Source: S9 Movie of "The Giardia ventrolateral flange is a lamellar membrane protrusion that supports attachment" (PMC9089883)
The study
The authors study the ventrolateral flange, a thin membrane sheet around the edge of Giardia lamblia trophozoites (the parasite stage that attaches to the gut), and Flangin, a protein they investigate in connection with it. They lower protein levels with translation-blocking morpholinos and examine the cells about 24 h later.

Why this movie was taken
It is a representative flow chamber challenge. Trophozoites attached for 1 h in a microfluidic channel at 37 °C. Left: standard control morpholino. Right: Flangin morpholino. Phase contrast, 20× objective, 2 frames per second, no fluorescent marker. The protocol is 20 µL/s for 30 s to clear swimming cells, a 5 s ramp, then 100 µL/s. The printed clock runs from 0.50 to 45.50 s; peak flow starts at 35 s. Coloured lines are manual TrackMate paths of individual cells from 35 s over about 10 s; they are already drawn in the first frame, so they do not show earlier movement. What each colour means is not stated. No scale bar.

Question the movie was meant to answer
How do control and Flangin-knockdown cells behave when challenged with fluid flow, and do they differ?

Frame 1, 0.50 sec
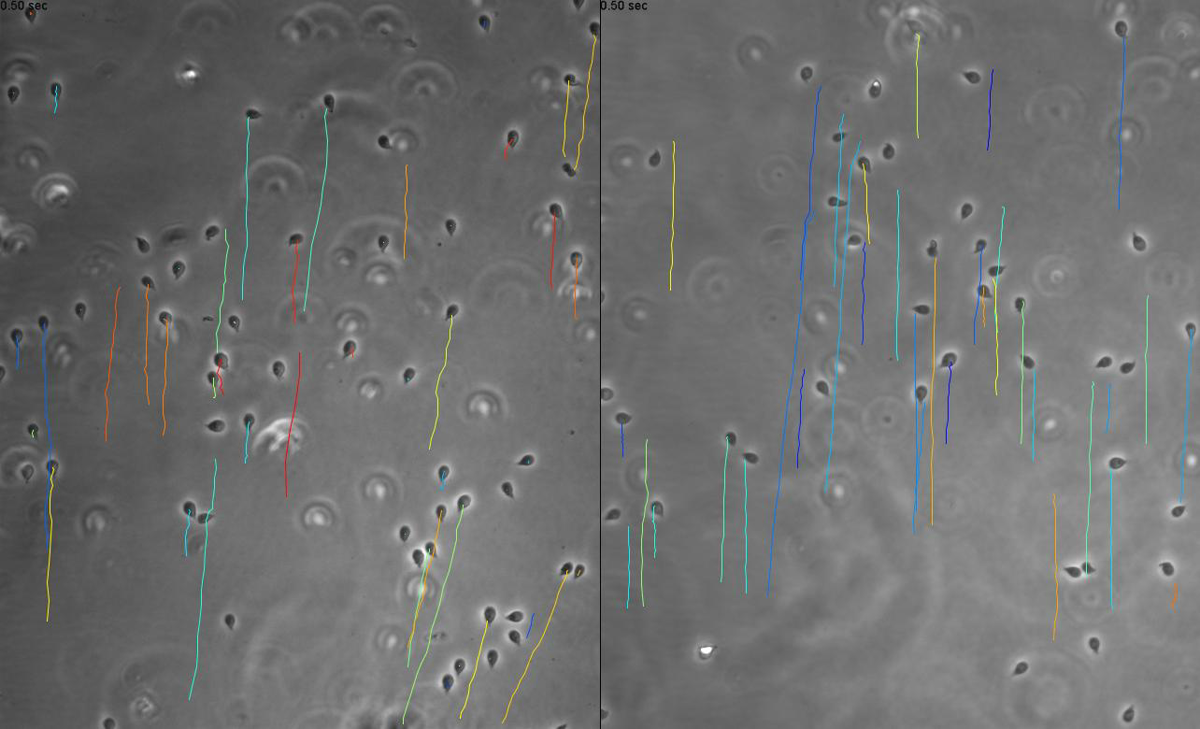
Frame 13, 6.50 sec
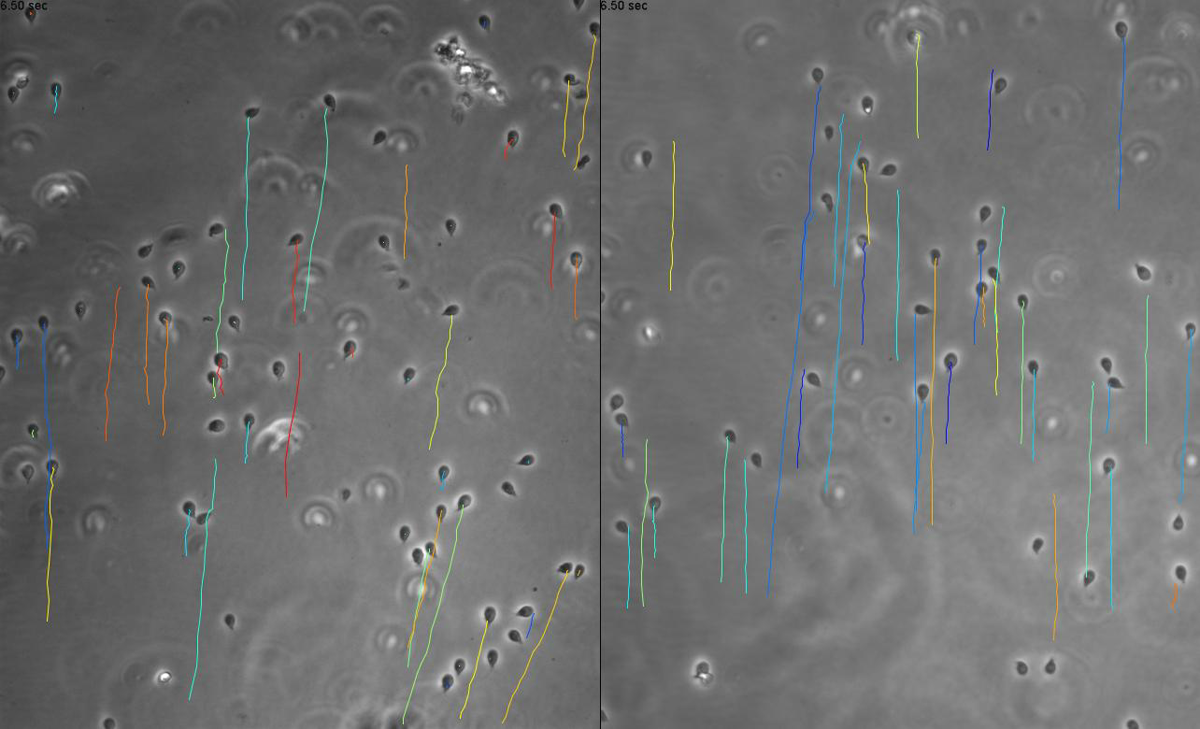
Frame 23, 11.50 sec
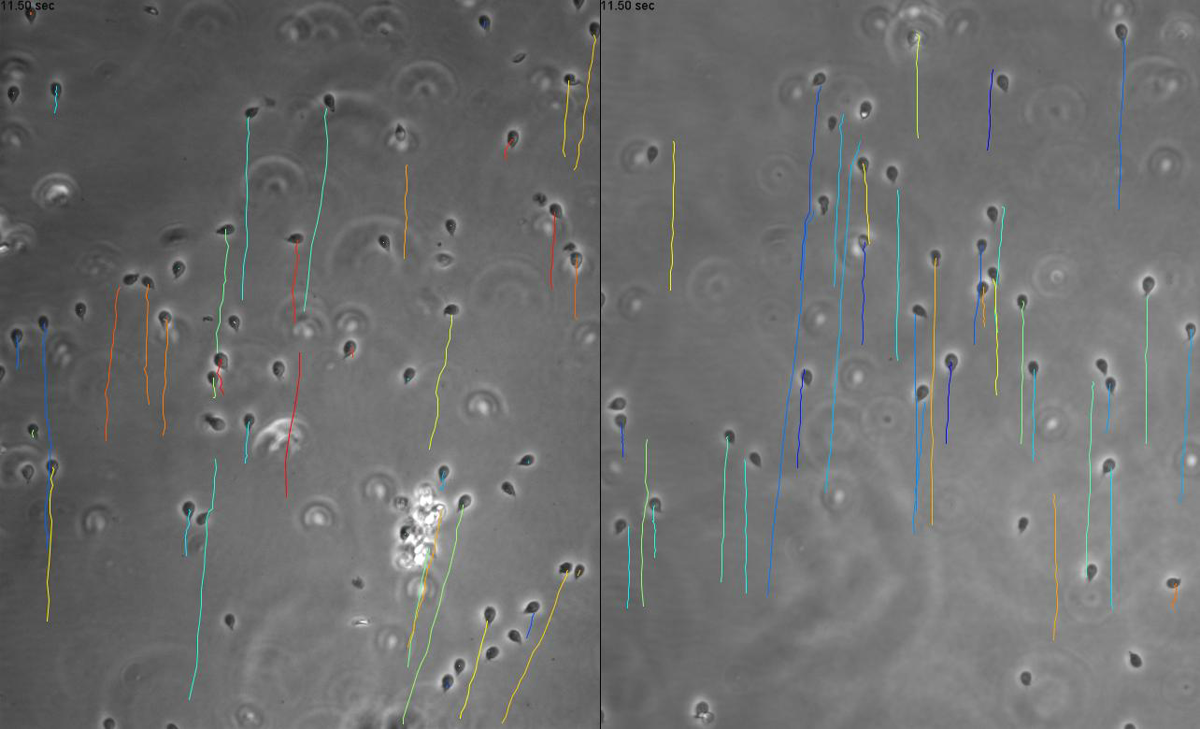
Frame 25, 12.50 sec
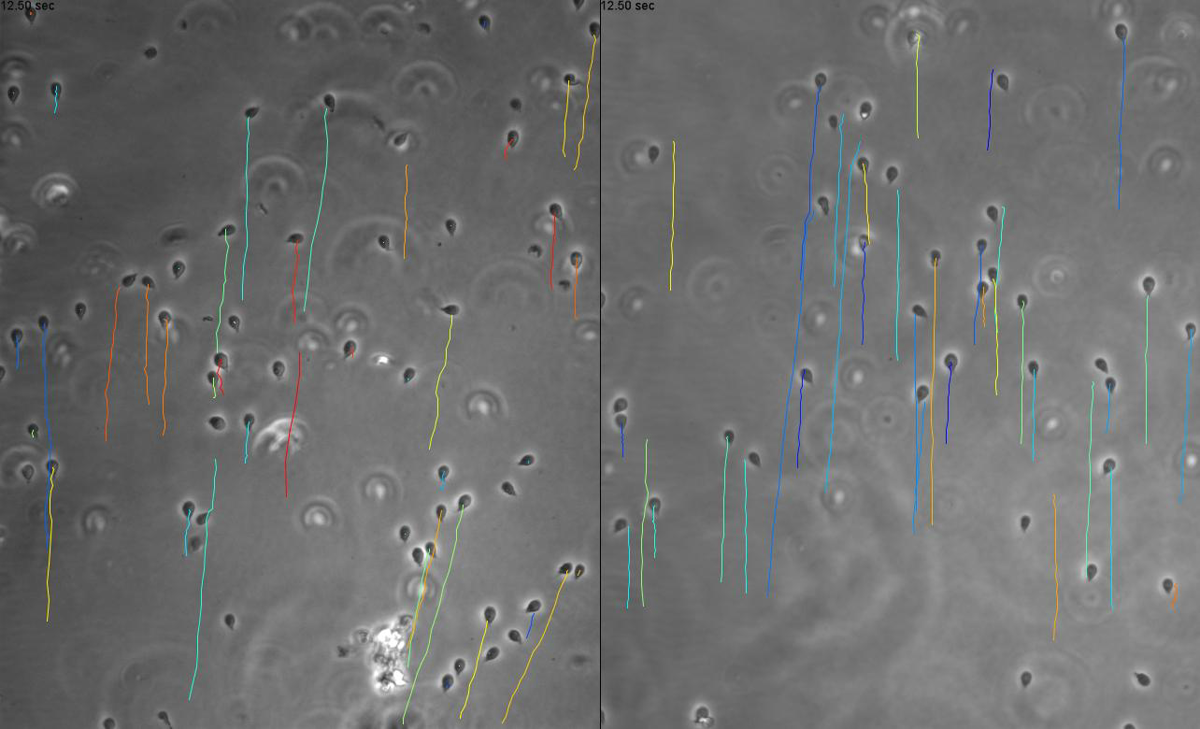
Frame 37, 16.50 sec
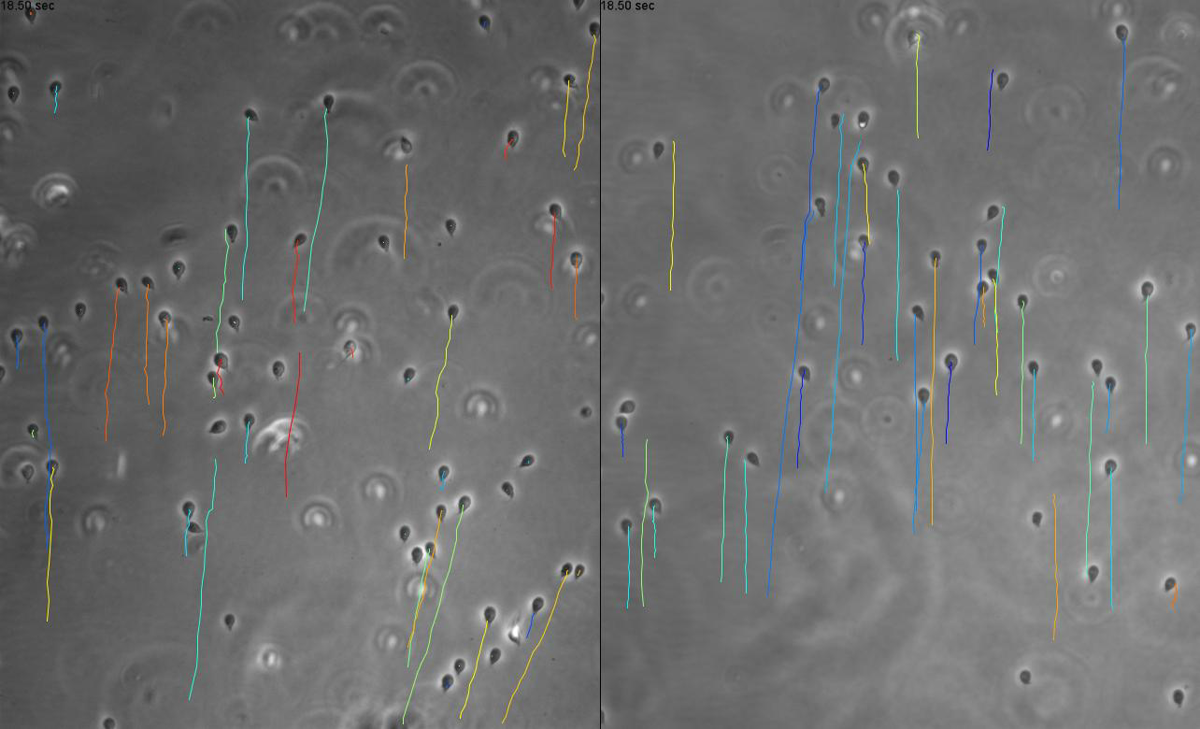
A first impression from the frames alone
Knockdown cells turn and skate before strong flow is applied. Seen: during clearing flow many sharply focused knockdown cells turn, shift sideways or creep upstream, while most controls hold their place. The contrast is strongest in the first 6 s and weakens later. Inference: flagella may move cells whose discs are only loosely engaged, so the knockdown may have a defect in settling or sealing before any flow challenge. It could also be that fewer cells had finished attaching after the 1 h incubation.

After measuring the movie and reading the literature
Flangin-depleted cells glide and turn before the challenge
In one pair of channels, 22 of 34 Flangin-depleted Giardia but only 5 of 54 control cells shifted noticeably in the first six seconds of rinsing, and the depleted cells swung to face the current and mostly settled, but whether losing Flangin or a difference between the two channels caused this is untested.

The first reader's observation holds in this recording. In the first six seconds of clearing flow, 22 of 34 knockdown cells moved more than 3 pixels, against 5 of 54 controls; median shifts were 5.9 and 0.2 pixels. The images do not drift. Turning of more than 30 degrees was seen in 64% of 33 knockdown cells and 9% of 53 controls. Knockdown headings start nearly random and end with the pointed tail downstream, as in controls. The movement mostly fades within about 8 seconds, leaving a small excess; 33 of 36 knockdown tracks last to frame 66. The suggested concentration near the bottom and sides is not supported.

The cause is untested. There is one channel per condition, no period known to be without flow, no contact imaging and no rescue. The one available per-cell test went against the idea of loosely attached cells: early skating did not predict later sliding in knockdown cells (rho -0.31, p=0.14, n=25). Early knockdown steps are mostly anterior-first (62% of 189) and partly upstream, which suggests flagellar drive, but the few moving controls do the same, and later knockdown steps are mostly sideways.

Flow is a further problem. Control flow rises during clearing. Early flow in the knockdown channel may have been faster, but the few floaters do not prove it: the best match, 458 pixels per frame, was beaten by a decoy frame. When control flow rose, 10 of 50 controls turned by more than 30 degrees. Flow can therefore explain part of the turning. It explains skating less well, since only 1 of 51 controls shifted more than 3 pixels in frames 37-49, against 11 of 36 knockdown cells, although two misaligned controls did move later.

The best reading, held at somewhat under even odds, is that many knockdown cells here were skimming rather than parked. It fits the source's report that knockdown cells lack normal lateral-shield contact and earlier work defining skimming as the first attachment stage (PMC3150270). Complete disc seals and normal static attachment in the source speak against it, and a settling or flow-history difference between channels is a serious rival.

Fig 7 and the text read quantify only from 35 s; a sister paper does likewise. What is new is the pre-challenge movement in this one channel. The deciding test is blinded tracking of the clearing phase in the six assays already made, plus a no-flow period, beads to measure flow, and a Flangin rescue.

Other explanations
(1) Channel or history difference, about 0.33: fewer KD cells had settled, or loading, temperature, time or prior flow differed. For: n=1 channel each; movement fades in seconds; controls are already aligned (0.70) at f1. Against: a weak KD excess persists to f69. The six-assay result of the paper concerns later sliding and does not test this.
(2) Unequal clearing flow, about 0.2; it may explain part of the turning. Control flow clearly rises: floaters seen again 15-150 px away in the next frame fall from 15/28 (f2-14) and 16/21 to 3/18, 1/6 and 0/12; speeds go from about 50-60 to 200-500 px/frame (with some mismatches, including 231-244 early and negative values). Faster early flow in KD is suggested, not shown: 0/4 KD floaters reappear nearby (too few), one pair matches at 458 px/frame (correlation 0.85), but a decoy frame reached 0.91; the f6-7 match (0.47) is no better than decoys and f3-4 is ambiguous. Automatic links in KD also gave slow steps (13-75 px, f12-22), perhaps swimmers. Against this rival: at raised flow 10/50 controls turned >30 deg but only 1/51 shifted >3 px in f37-49; KD steps are partly upstream. Yet two misaligned controls did move 20 px or more after f34.
(3) Drift, focus or tracking artefact, <0.02.

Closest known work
Nearest: PMC3150270 (opened at passages): defines skimming as the first attachment stage, with bare area lifted; PF16 knockdown slows attachment and reduces skimming. Same kind of movement, different protein, opposite direction.
PMC9089883 (source, opened at passages): same movie; faster sliding at peak flow and incomplete contact by TIRF, no pre-challenge movement.
PMC8986099 (opened at passages): same device and protocol with DAAP1 depletion; faster sliding and more loss, measured from 35 s; no clearing-phase movement in the passages read.
PMC4031982, PMC4804285 (abstracts only): sperm turn into flow.
Left as new: excess skating and turning in one Flangin-knockdown channel during clearing flow (22/34 vs 5/54 cells), cause untested.

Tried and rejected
- Panel drift: negligible.
- Lower field or side-edge concentration: not significant.
- Early skaters slide farther later: no correlation in KD (rho -0.31, p=0.14, n=25) or control (rho 0.17, p=0.33, n=36).
- Late movement predicts sliding: control only (rho 0.42, p=0.011), not KD (rho 0.01).
- Slower control flow as sole cause: controls rarely shift after flow rises (1/51).
- Proof of faster early KD flow by floater matching: not achieved; decoy frames match as well.
- Loss of moving cells producing the decay: survival similar, 33/36 and 50/55.
- Clock offset: both panels begin sliding near f70, so the challenge is synchronised.

